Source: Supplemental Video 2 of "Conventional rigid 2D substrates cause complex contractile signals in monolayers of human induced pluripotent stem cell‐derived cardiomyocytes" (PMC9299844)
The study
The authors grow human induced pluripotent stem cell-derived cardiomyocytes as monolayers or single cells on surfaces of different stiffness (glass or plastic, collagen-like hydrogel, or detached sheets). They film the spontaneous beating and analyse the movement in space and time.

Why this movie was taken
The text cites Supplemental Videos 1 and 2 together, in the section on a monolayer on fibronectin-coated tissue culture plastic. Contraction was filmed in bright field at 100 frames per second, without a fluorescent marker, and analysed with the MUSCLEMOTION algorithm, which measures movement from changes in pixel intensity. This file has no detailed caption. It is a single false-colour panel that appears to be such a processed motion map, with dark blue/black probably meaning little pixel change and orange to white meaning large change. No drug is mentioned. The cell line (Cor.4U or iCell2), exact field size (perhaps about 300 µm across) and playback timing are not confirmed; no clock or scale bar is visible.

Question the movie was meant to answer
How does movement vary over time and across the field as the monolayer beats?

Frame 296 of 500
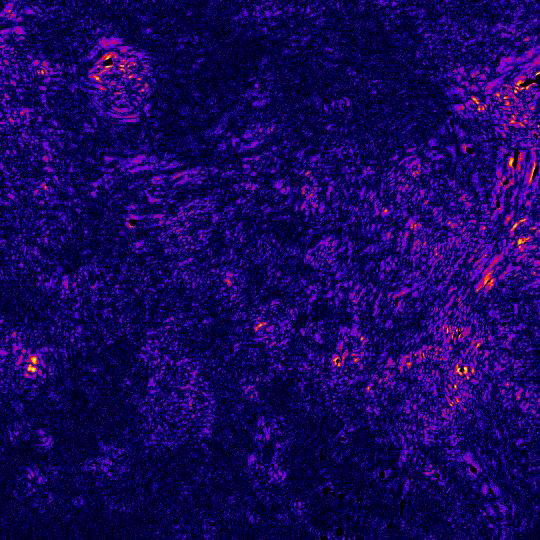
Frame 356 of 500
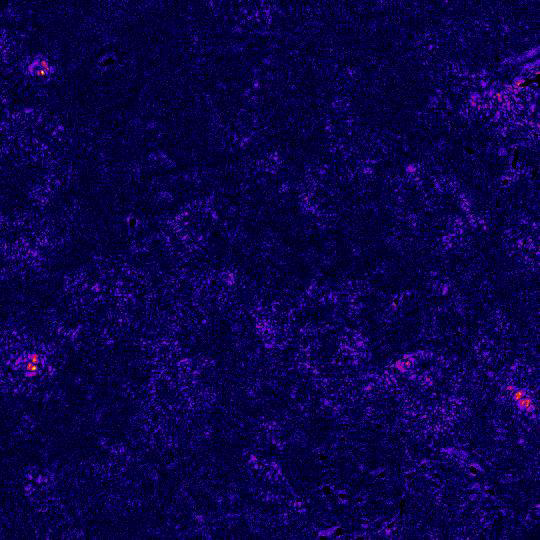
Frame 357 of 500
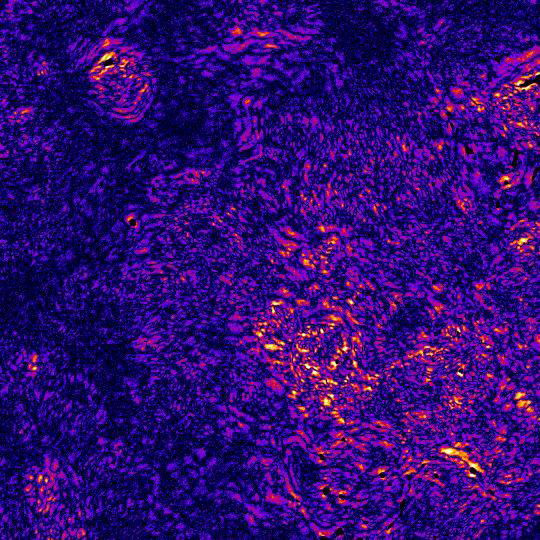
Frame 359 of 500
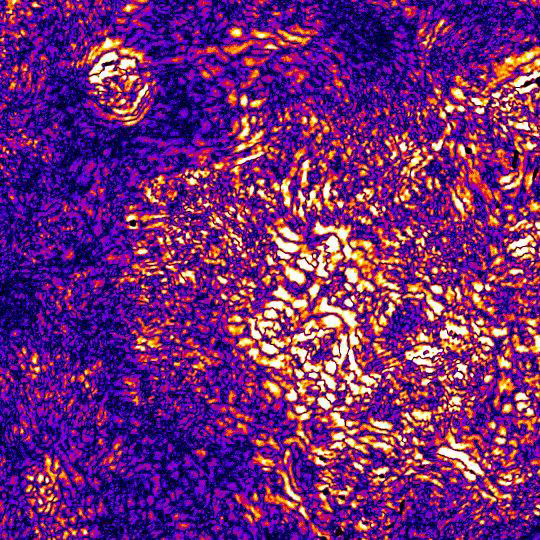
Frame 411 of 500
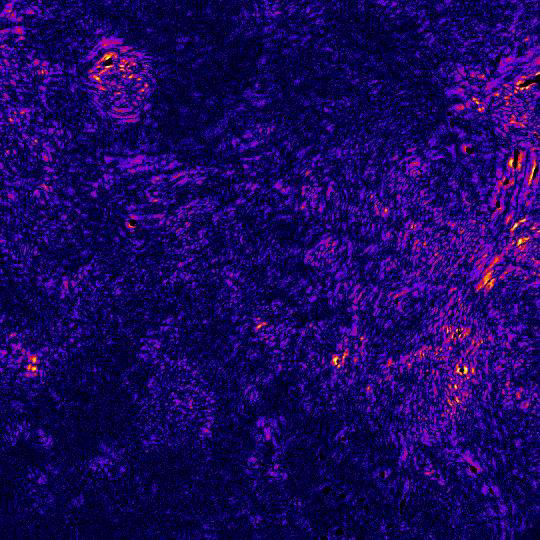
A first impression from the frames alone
Central movement partly cancels mid-beat, then returns in a different pattern. Central cells move strongly at frames 129, 243 and 359, are clearly weaker at 143, 257 and 371, and are strong again with a different fine pattern at 157, 271 and 385. Right-hand and lower regions are strong during or after the dip. One action potential normally gives one calcium transient and one twitch, so a second local rise is probably mechanical: early shorteners are stretched back toward rest and then carried elsewhere by later or longer-pulling neighbours. A local after-contraction from a second calcium release is a less likely alternative that the map cannot exclude.

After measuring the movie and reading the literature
Heart-cell sheet moves twice in each beat
In one filmed sheet of human stem-cell heart cells, the middle moves, falls back towards rest and moves again within each beat while cells on the left move once; the paper already plots this and explains it as neighbouring cells pulling on each other.

The cause cannot be tested in this file: it holds unsigned, colour-mapped motion, with no raw film, no calcium and no local intervention. What can be tested is the waveform, in one field.

The waveform is real. In the centre, movement away from rest peaks early, falls and rises again: the fall is in 5 of 5 beats and the return in 4 of 4, the fifth being cut off. Five of nine large squares show more than one peak and four show one. Of 324 small tiles, 140 dip by more than 10% in all four complete beats and 119 hardly dip in any; the map repeats with r of 0.976-0.988. Clipping and duplicated frames do not explain it.

The fine pattern at the second rise differs from the first (r = 0.05, against 0.97 for the same early phase in two beats). I first took this as a separate return path special to the centre. The wider test weakens that: early-late matches are also low in tiles without a dip (median 0.41-0.51, against 0.25-0.34 with one), and only 7 of 27 dip tiles stay below 0.3 in every beat. Large movement alone can scramble the match.

The paper already has the result. It says that central cells in these videos seem to contract twice, and Figure 5G and 5H match my traces and peak counts square by square. I infer that the plotted recording is this one. Video 1 is the same recording, so there is no independent repeat here.

A mechanical origin is favoured by evidence from the paper's other preparations: similar action potentials, similar average calcium, single-peaked isolated cells, and fewer extra peaks after detachment or on hydrogel. In this film, 104-110 of 324 tiles rise while the centre falls, in each complete beat, which fits pull-back by neighbours without showing it. The authors' chain model gives stretch and reversal, but its chosen five-cell stiff case mostly gives one main averaged peak, so it does not reproduce this waveform closely. A texture effect of the unsigned measure and a local second calcium release remain less likely but open.

The nearest paper is the source itself. The first reader's observation is right and its mechanical reading is plausible and published; the exact order of pulling is untested. Low interest as a lead.

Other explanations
1. Texture matching by the absolute-difference measure. FOR: MUSCLEMOTION's authors warn about amplitude with repetitive patterns or saturated pixel movement; the fine pattern decorrelates quickly even on one rise (357 against 362 r = 0.27). AGAINST: irregular texture, little clipping, fewer extra peaks after detachment or on hydrogel. Raw displacement was not available, so the reader's second refuting test stays open. As sole cause about 10%; it may alter dip depth.

2. Second calcium release (after-contraction). AGAINST: same phase and place in 5 of 5 beats; similar action potentials; single-peaked isolated cells; dependence on attachment. FOR: no calcium in this field; the authors cannot exclude local differences and call fast spatial calcium imaging technically very difficult. About 5%.

3. Speed map, with contraction and relaxation as two peaks. AGAINST: long left plateaus and the matching motion traces of Figure 5G. Below 2%.

4. Focus or vertical movement. Bright field cannot separate it; not field-wide, since 119 of 324 tiles have no dip in any beat. As sole cause about 3%.

5. Compression or clipping. Repeats between beats and appears in the paper's own traces. About 1%.

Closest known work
Nearest: PMC9299844 (opened; the source). Same recording by trace match, same dip, same class of explanation. What is left: only the comparison of early and late fine pattern, which proved not specific to the dip.

PMC5805275 (opened, passages): MUSCLEMOTION; reference-frame difference, no direction, saturation limits.

PMC13574337 (opened, passages): sarcomere tug-of-war in single stem-cell heart cells on stiffer gels; same idea, but between sarcomeres and largely random between beats, whereas this dip is fixed.

PMC7511828 (opened, passages): motion vectors in cell sheets; the central region may be passively stretched; no mid-beat dip seen in the passages read.

PMC9686332 (opened, passages): stiff monolayers, cites the source; no dip analysis seen.

PMC13378479 (search abstract only): later hydrogel work.

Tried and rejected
My first report's claim that the centre never retraces its path rested on one beat. Over four beats and 81 tiles it is weaker and not specific to the dip; withdrawn as a finding. The left plateau, also single-peaked, matches poorly too (0.28 or less for frames 357-359 against 397-410), while the upper-left body does retrace (0.89), so the test can find a match.

Speed map, clipping, duplicated frames and field-wide focus change were rejected as main causes. Video 1 was opened hoping for raw or independent film; it is the same processed recording.

The colour map could not be inverted exactly (mean RGB distance about 40), so a check and a check values are approximate; a check uses plain RGB mean and finds the same dip. Tile counts depend on scale: 189 above 10% in a check against 147-157 in a check.

